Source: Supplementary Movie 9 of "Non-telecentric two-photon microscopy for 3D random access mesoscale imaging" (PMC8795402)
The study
The authors modify the laser path of a standard two-photon microscope so that a diverging beam enters the objective, changing the field of view and the size of the excitation spot, and try the system on zebrafish, mouse and fruit fly nervous tissue.

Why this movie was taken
It is a test of the intermediate nTC1 setting (1.5 mm field of view) on living mouse somatosensory cortex, seen through a cranial window (3 mm craniotomy). The Thy1-GCaMP6f (GP5.17) mouse expresses the calcium indicator GCaMP6f in pyramidal neurons; it gets brighter when calcium rises. The mouse was awake, head-fixed and free to move on a treadmill; the recording is of spontaneous activity. Single greyscale panel, one image plane, 1,024 x 1,024 pixels, 0.5 Hz (about 2 s per scan). A title card comes first, and the same sequence is looped 3 times. No clock or scale bar is visible in the frames supplied; playback speed is not stated.

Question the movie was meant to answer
At this field size and scan rate, what cellular detail and what changes in calcium signal, if any, can be made out, and where in the field?

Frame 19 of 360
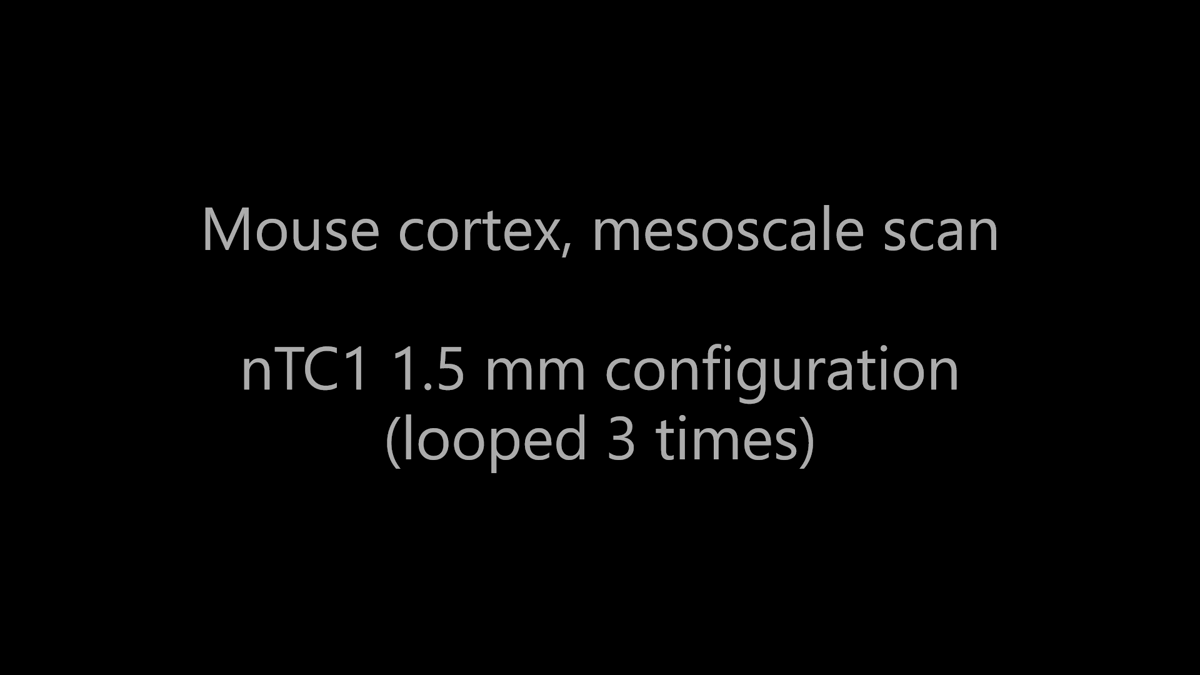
The system is the somatosensory cortex of an awake mouse, where pyramidal neurons, the main excitatory cells, integrate inputs from thalamus and other cortical cells on their dendrites and fire when depolarised enough. Each spike opens voltage-gated calcium channels; calcium enters, binds the calmodulin part of GCaMP6f and makes it brighter, until pumps and buffers bring it down again. In Thy1-GCaMP6 lines the indicator labels a subset of pyramidal cells, largely in layers 2/3 and 5, and tends to be sparse in nuclei, so a resting soma can look like a ring. Blood vessels lack the indicator and should appear as dark gaps.

The experiment asks whether spontaneous activity can be read from single cells across 1.5 mm. At about 1.5 µm per acquired pixel, a 10–15 µm soma should be resolvable. Time is the tighter limit: GCaMP6f responses to single spikes usually fade within a second, so a scan every 2 s will miss many and favour bursts or sustained firing. Treadmill movement could also shift cells through the plane and mimic signal changes.

This frame is only the title card, so the cortex's present state is unknown. Because the sequence loops three times, repeated events will not be independent evidence.

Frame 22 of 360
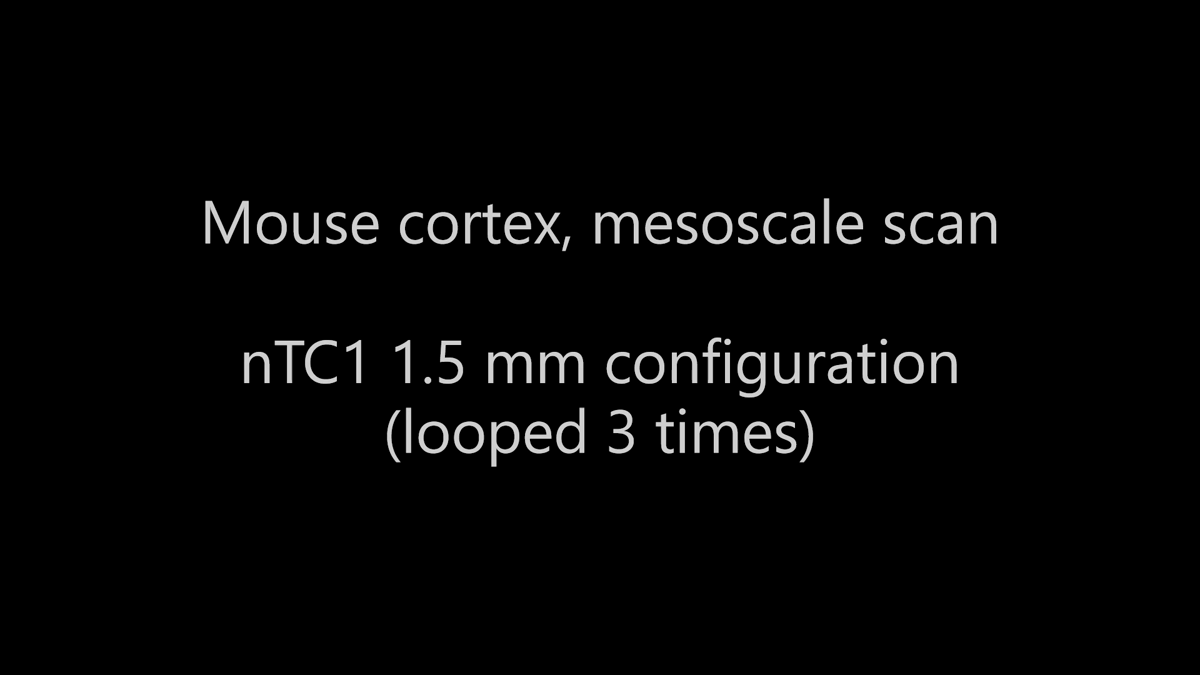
The cortex is still out of view: only the title card is showing, and its lettering growing brighter is an editing fade that carries no calcium signal. Nothing about the pyramidal neurons, their firing or the vessels between them can be read from this interval, and it neither supports nor weakens the earlier expectations.

When tissue does appear, its first scans can set each neuron's starting brightness, but not a true resting level. In an awake mouse some cells may already be firing, and a bright soma could equally reflect high GCaMP6f expression or a better position in the focal plane. Only a cell that brightens and dims against steady neighbours would point to a calcium change; many cells changing together with a shift in position would suggest brain movement.

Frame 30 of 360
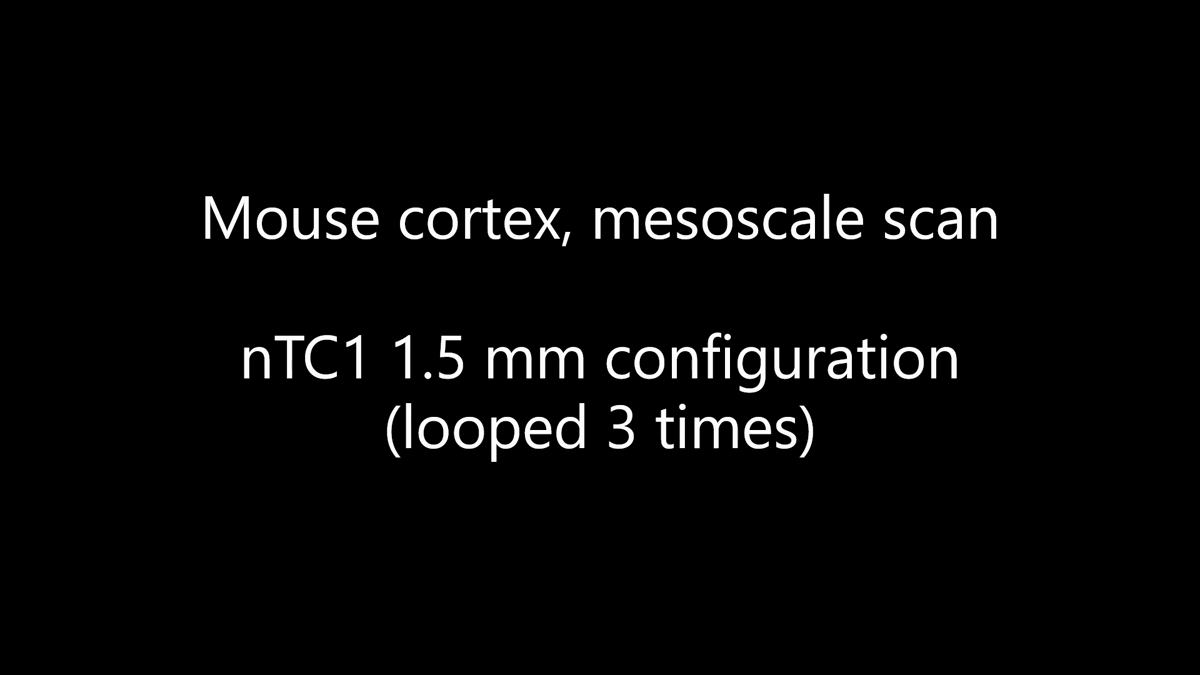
The cortex has still not been shown: the title card has only finished fading in, so these frames hold no tissue, no GCaMP6f signal and no information about pyramidal firing. The expectations set out earlier stand untested.

One point will matter once cells appear. A single optical plane across 1.5 mm of somatosensory cortex probably spans several functional columns, each a few hundred micrometres wide in mouse, so neurons at opposite sides need not share inputs or fire together. The brain surface is also curved, and a flat plane may cut different depths at centre and edge. A regional difference in the number of labelled somata could therefore reflect layer, window position or optical quality toward the margin rather than a difference in activity.

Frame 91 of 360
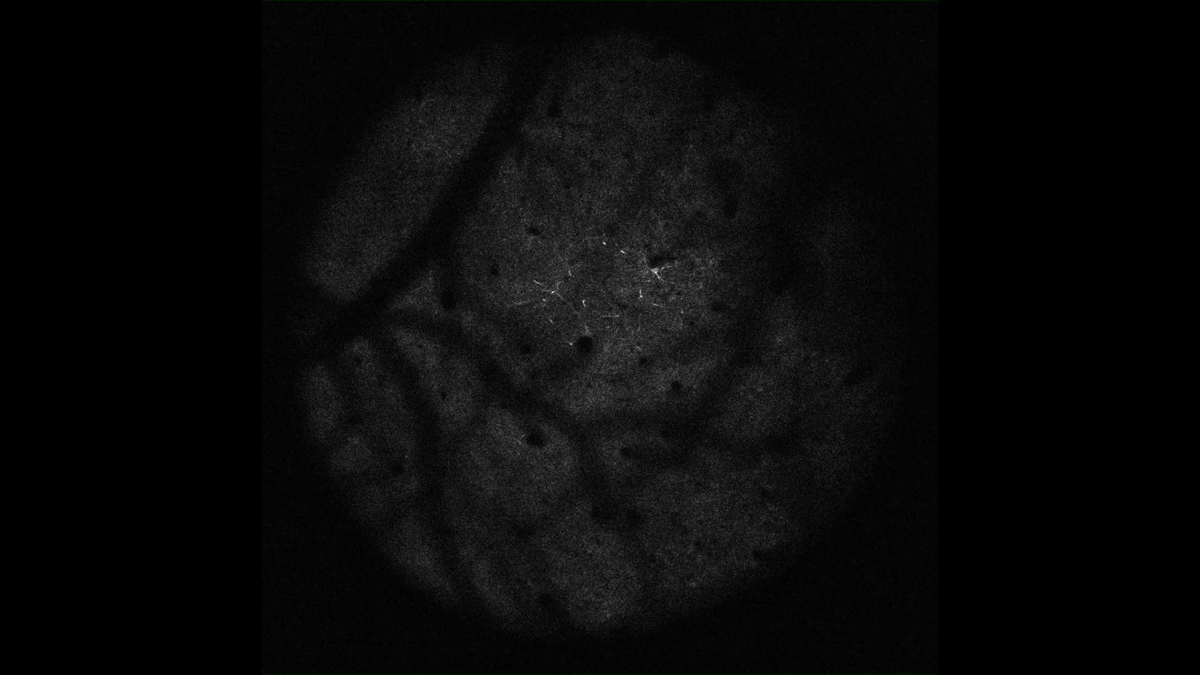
The cortex is now in view, and its strongest GCaMP6f signal lies in thin, branching processes rather than in cell bodies. These are probably dendrites of one or a few pyramidal neurons, broken into short pieces where they leave the plane. They occupy a patch about 400 µm wide, a plausible spread for an apical tuft, the branches that gather long-range input near the brain surface. Calcium entering during a dendritic spike or burst could light them together, but high expression would look the same in one scan. The brightest spot, about 12 µm across beside a vessel with processes radiating from it, could be a thick branch point, a small cell body or even another cell type.

Dim, grainy signal elsewhere is probably neuropil, a mesh of labelled processes too fine to separate. Broad, blurred dark branches are probably surface vessels shadowing the tissue below, while larger, sharp round gaps fit vessels diving inward.

No clear ring-shaped soma stands out among the lit processes, so the plane there is probably superficial, around layer 1. Beyond the surface vessels, near the edge of the lit tissue, a few rounded, roughly soma-sized profiles rise slightly above the neuropil; the flat plane may reach upper layer 2 there.

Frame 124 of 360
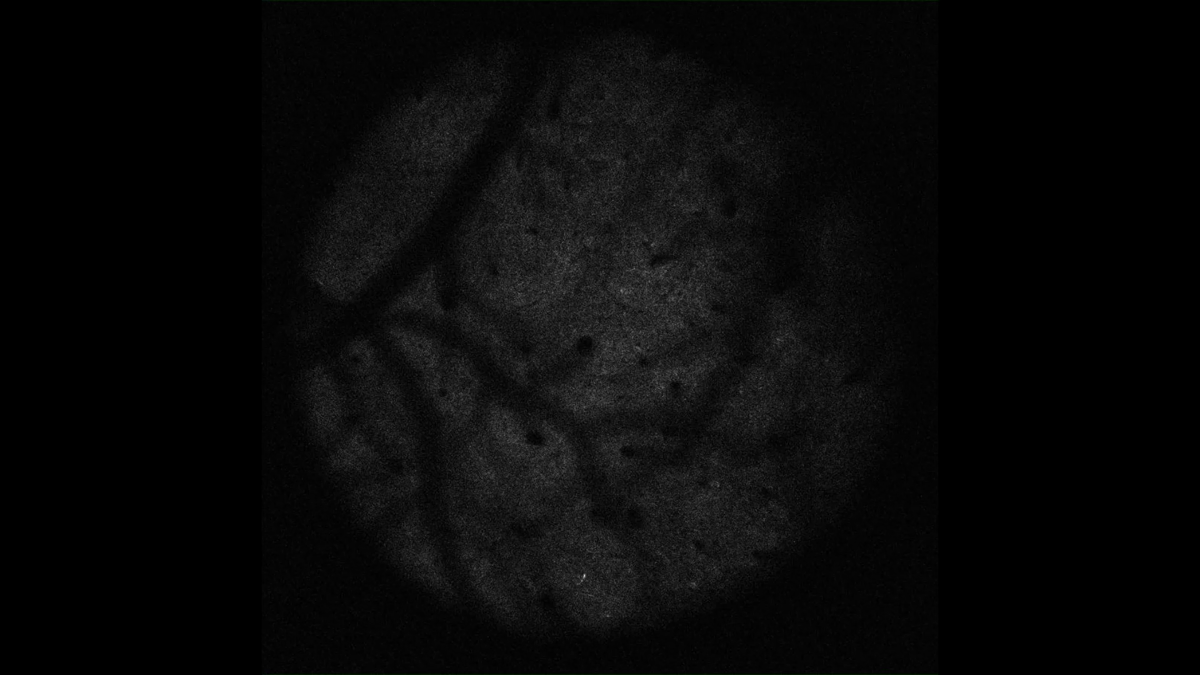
Pyramidal dendrites show brief calcium events with rapid turnover. The first patch goes dark within one 2 s scan as a broader event replaces it: some 30 different short processes light across about 0.9 mm, from the central cortex to the far side of a surface vessel. The neuropil brightens with them by about 7% overall and up to 15% locally, so many weakly active or out-of-focus processes probably join in. Nearly all clear by the following scan, and only isolated twigs then flicker for several scans.

About 18 s after the first patch, two clusters flare together. One is new; the other is the bright spot beside the vessel with its radiating branches, which goes dark by the next scan while the new cluster stays partly lit. By the current frame only one small group remains, near the edge of the lit disc. That disc is 1.3 mm wide, narrower than the craniotomy, so its edge is probably an optical limit.

Tissue shifts of at most about 2 µm cannot explain lit sites moving hundreds of micrometres. The vessel-side cluster flared again without its earlier neighbours, so the first patch probably mixed at least two neurons. Dendritic calcium spikes or backpropagating bursts would light several branches together; the movie cannot separate these. The spot may be an apical trunk at its branch point or a small superficial soma.

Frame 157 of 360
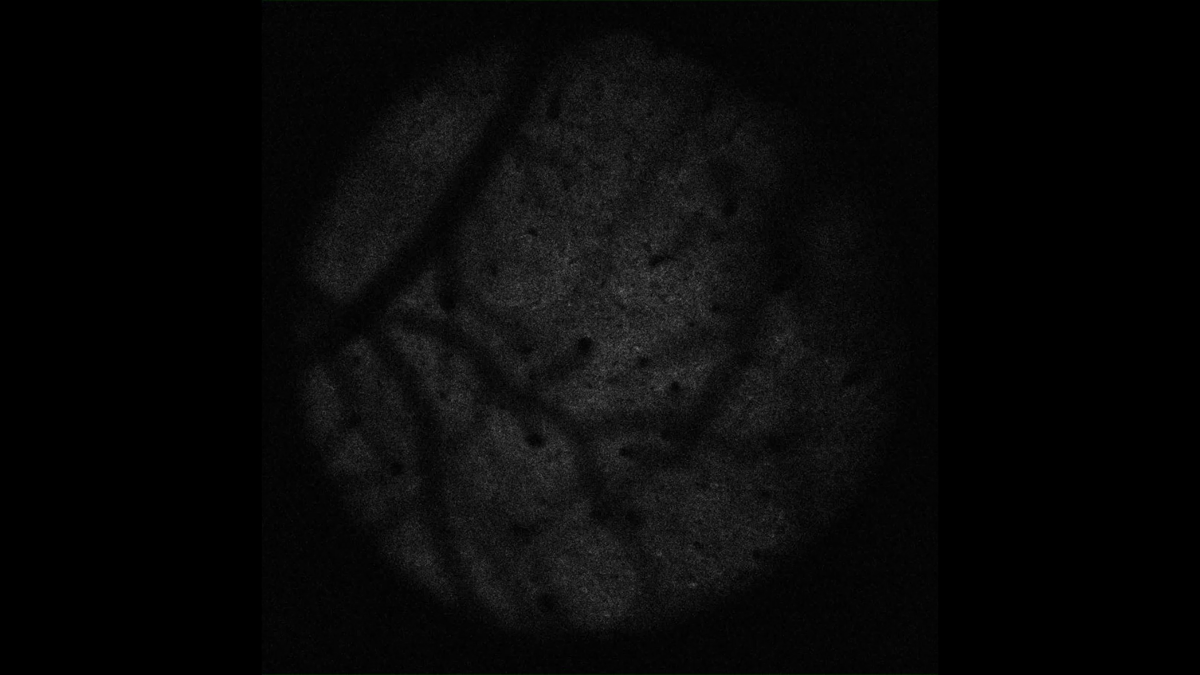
Pyramidal dendrites fire in a cluster of strong events within about 10 s, then fall largely quiet. First, many short processes light together across roughly 400 µm of central cortex, with fainter ones nearer the edge of the lit disc, and all are dark one scan later. Branches fanning from the spot beside the small vessel then flare with a neighbouring group. The next scan holds the strongest event so far: more than 30 fragments over about 550 µm, the brightest packed within 150 µm beside that vessel. Most are not the fan's own twigs, so other neurons probably joined rather than one tuft staying lit.

The neuropil rises with these bursts, by 8–13% in the central cortex and much less in the distant half. Several neurons were therefore active within the same scan, perhaps sharing an input or a change in arousal, though the movie shows neither. The signal beyond the tissue stays flat and shifts are about 2 µm at most, so lighting or movement is an unlikely main cause.

A small group near the disc edge follows, then a pause, a faint central event, and a patch about 300 µm wide next to the large surface vessel. This patch relights many of the processes in the cluster that flared with the fan about 20 s earlier, the same dendrites firing again. It has gone by the next scan, and the current frame is silent. Neighbouring tufts overlap, so patches cannot be counted as cells.

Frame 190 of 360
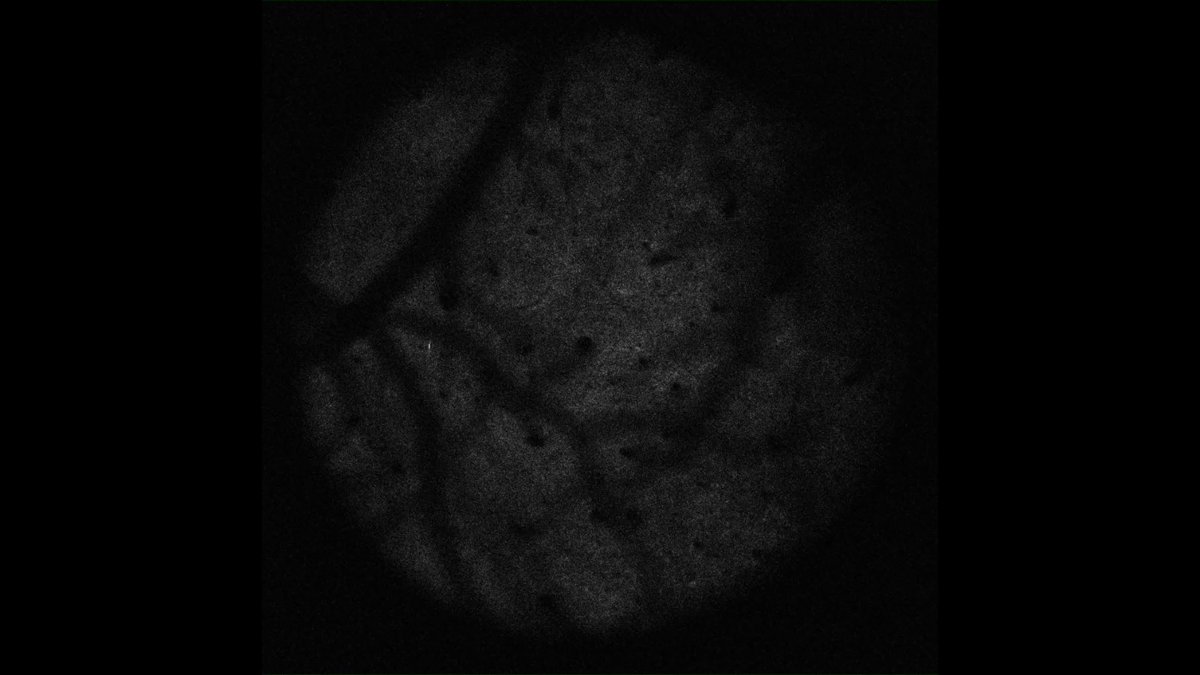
Pyramidal neurons stay almost silent for about 8 s, fire one broad burst of dendritic calcium, and are quiet again when the recording restarts. At first only isolated specks flicker. Two compact groups of processes then light in the central cortex, and in the next scan a different set of about 30 fragments spans roughly 700 µm, from near the large surface vessel to beyond the centre. That is wide for one apical tuft, so several neurons were probably active within the same 2 s scan, too coarse a window to show that they fired together. The central neuropil brightens by 8–9% in both scans, as expected if many finer or out-of-focus processes take part. Five fragments within about 120 µm remain for one more scan, and then all are dark.

The loop now begins again. The concentrated central patch and the wide event after it are the opening two scans shown a second time, as is the single short process left lit between two surface vessels. They are not a second burst following the first, and the gap between them says nothing about how soon the cortex can fire again.

A shared input or arousal could recruit such groups, but treadmill behaviour is not shown.

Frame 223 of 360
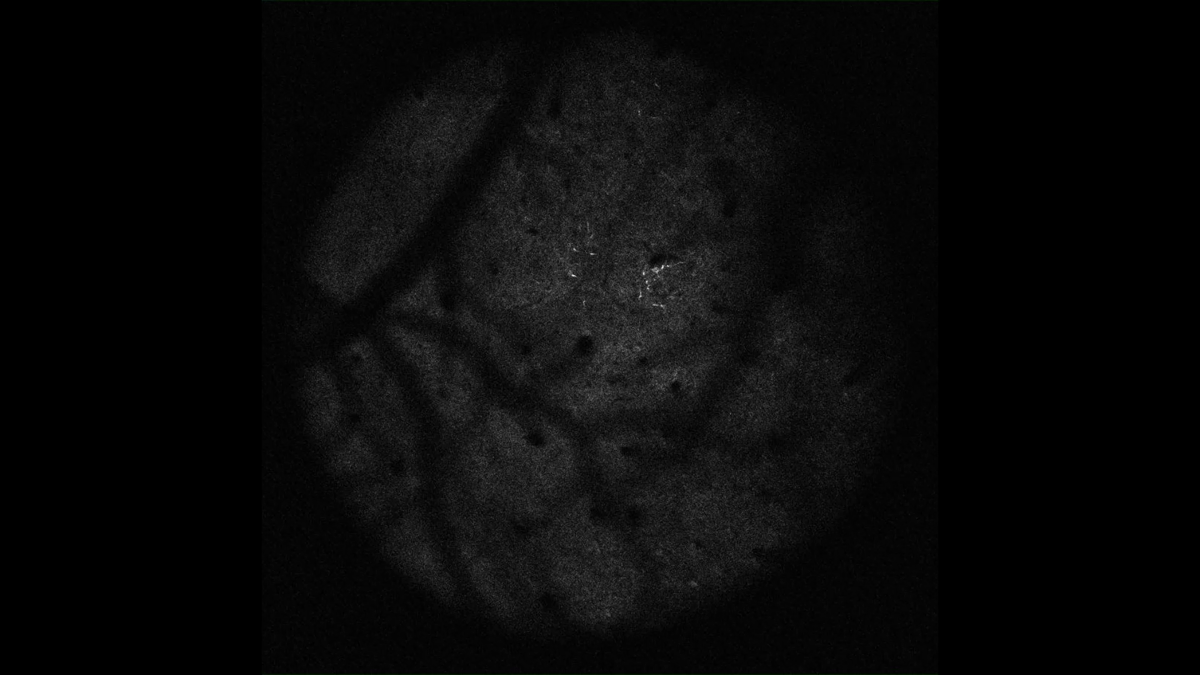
Pyramidal neurons pass from scattered, weak activity to repeated dendritic calcium events in the central cortex, all of it the opening part of the recording shown again. Faint processes light between two surface vessels, then beyond the large vessel. Next the spot beside the small vessel flares with a second cluster, which stays partly lit for one more scan. Changing sites and 2 s gaps give no clear evidence of a travelling wave. After a few processes near the disc edge, calcium rises in short fragments across about 400 µm of central cortex, with weaker ones elsewhere and the central neuropil up by about 10%. The next scan is silent: this broad event clears completely before two groups light in the current frame, the brighter fanning out beside the small vessel.

The spot at the base of this fan has now relit three times in about 28 s of recording, with different neighbours and partly different twigs. A compact fan suggests one neuron's branches; in mouse visual cortex the tuft branches of a layer 5 cell nearly always light together (PMC6974354). Slight depth changes could alter which twigs appear, or a second tuft may overlap. The broad patch more likely mixes several tufts. The small vessel itself keeps its size; bright processes beside it only mask part of its edge.

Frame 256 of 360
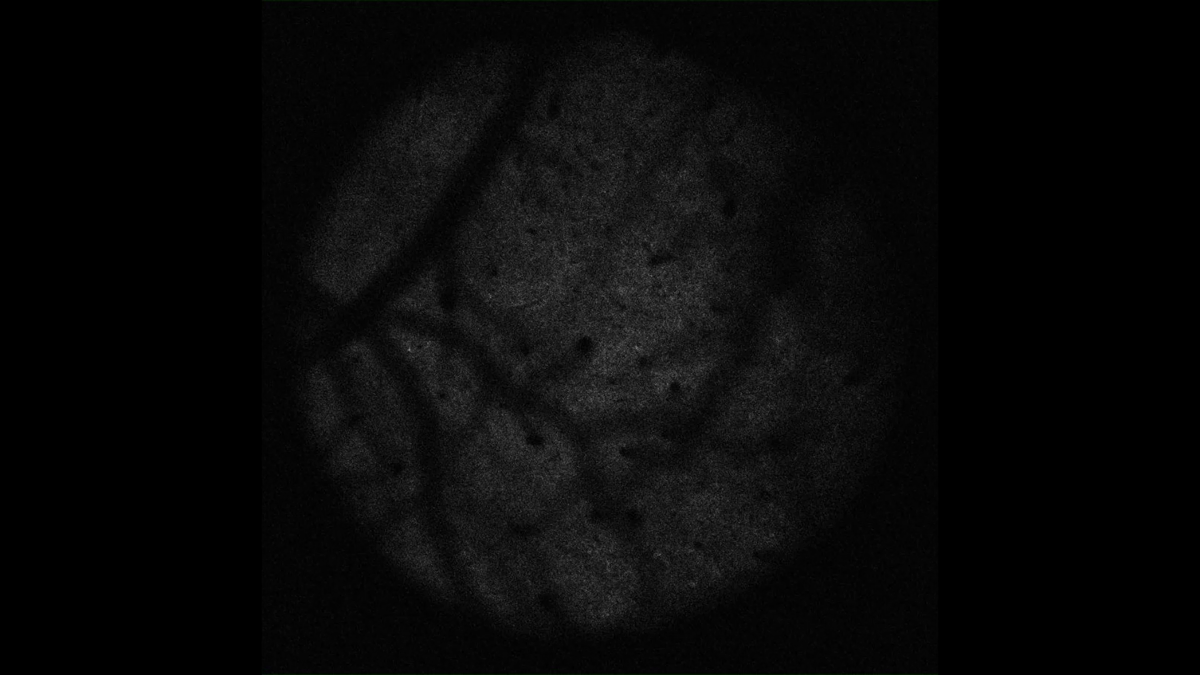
Pyramidal dendrites first reach their strongest event, then return to near silence with smaller local events along the way. The scan after the central fan holds more than 30 bright fragments over about 550 µm, crowded beside the small vessel, and the central neuropil rises by about 13%. Few of these are the fan's own twigs, so different branches, probably of other neurons, filled with calcium as the fan faded. They too are dark one scan later, as expected of fast GCaMP6f once calcium entry stops.

A few short processes next light within about 120 µm near the edge of the lit disc, probably one or two tufts. After a pause, some central processes brighten weakly, and then a patch about 300 µm wide lights between the large surface vessel and the centre for a single scan. Only isolated specks follow, including one between two surface vessels. In-plane shifts of no more than about 2 µm make movement an unlikely cause of the fading.

This quiet does not mean the neurons are silent: spikes that barely invade the tuft, or fade between scans, would be missed. Every scan here has been shown before in the same order, so the sequence is a replay and not a circuit repeating itself.

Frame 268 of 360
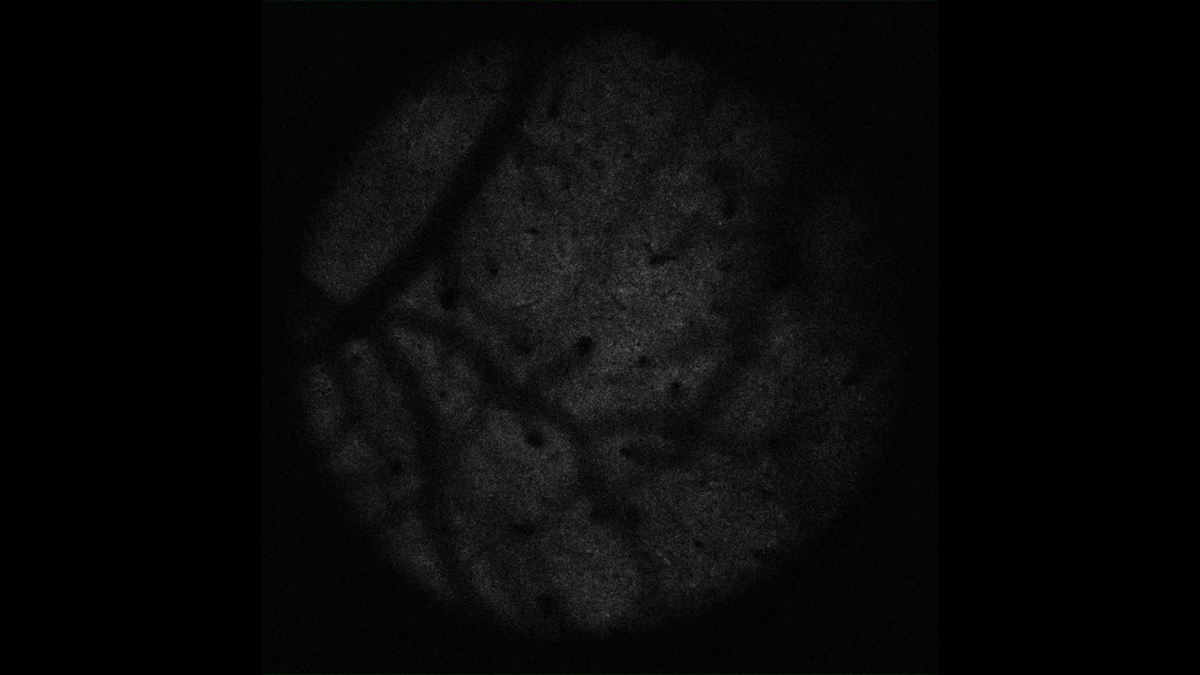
Pyramidal neurons go from near silence to a broad burst of dendritic calcium and back to silence within about 8 s. Two compact groups of processes light first in the central cortex, each roughly 100 µm across, with one beside a small vessel and a few weak twigs nearer the large surface vessel. By the next scan these have cleared, while about 30 different fragments are lit across some 700 µm, including a few toward the far edge of the lit disc. Almost none of the lit sites are shared between the two scans, so the active set was replaced rather than one tuft filling progressively; scans this slow cannot show a spreading wave. The central neuropil is 8–9% brighter in both scans while the distant half stays flat, which fits a regional rise in activity and not a change in lighting.

Only five central fragments, about 120 µm across, then remain bright. They probably belong to one or two tufts that fired late, and they too are dark by the end. Tissue shifts of 1–2 µm are too small to explain these changes. This is the same burst that closed the first showing, replayed exactly, so it adds no second example.

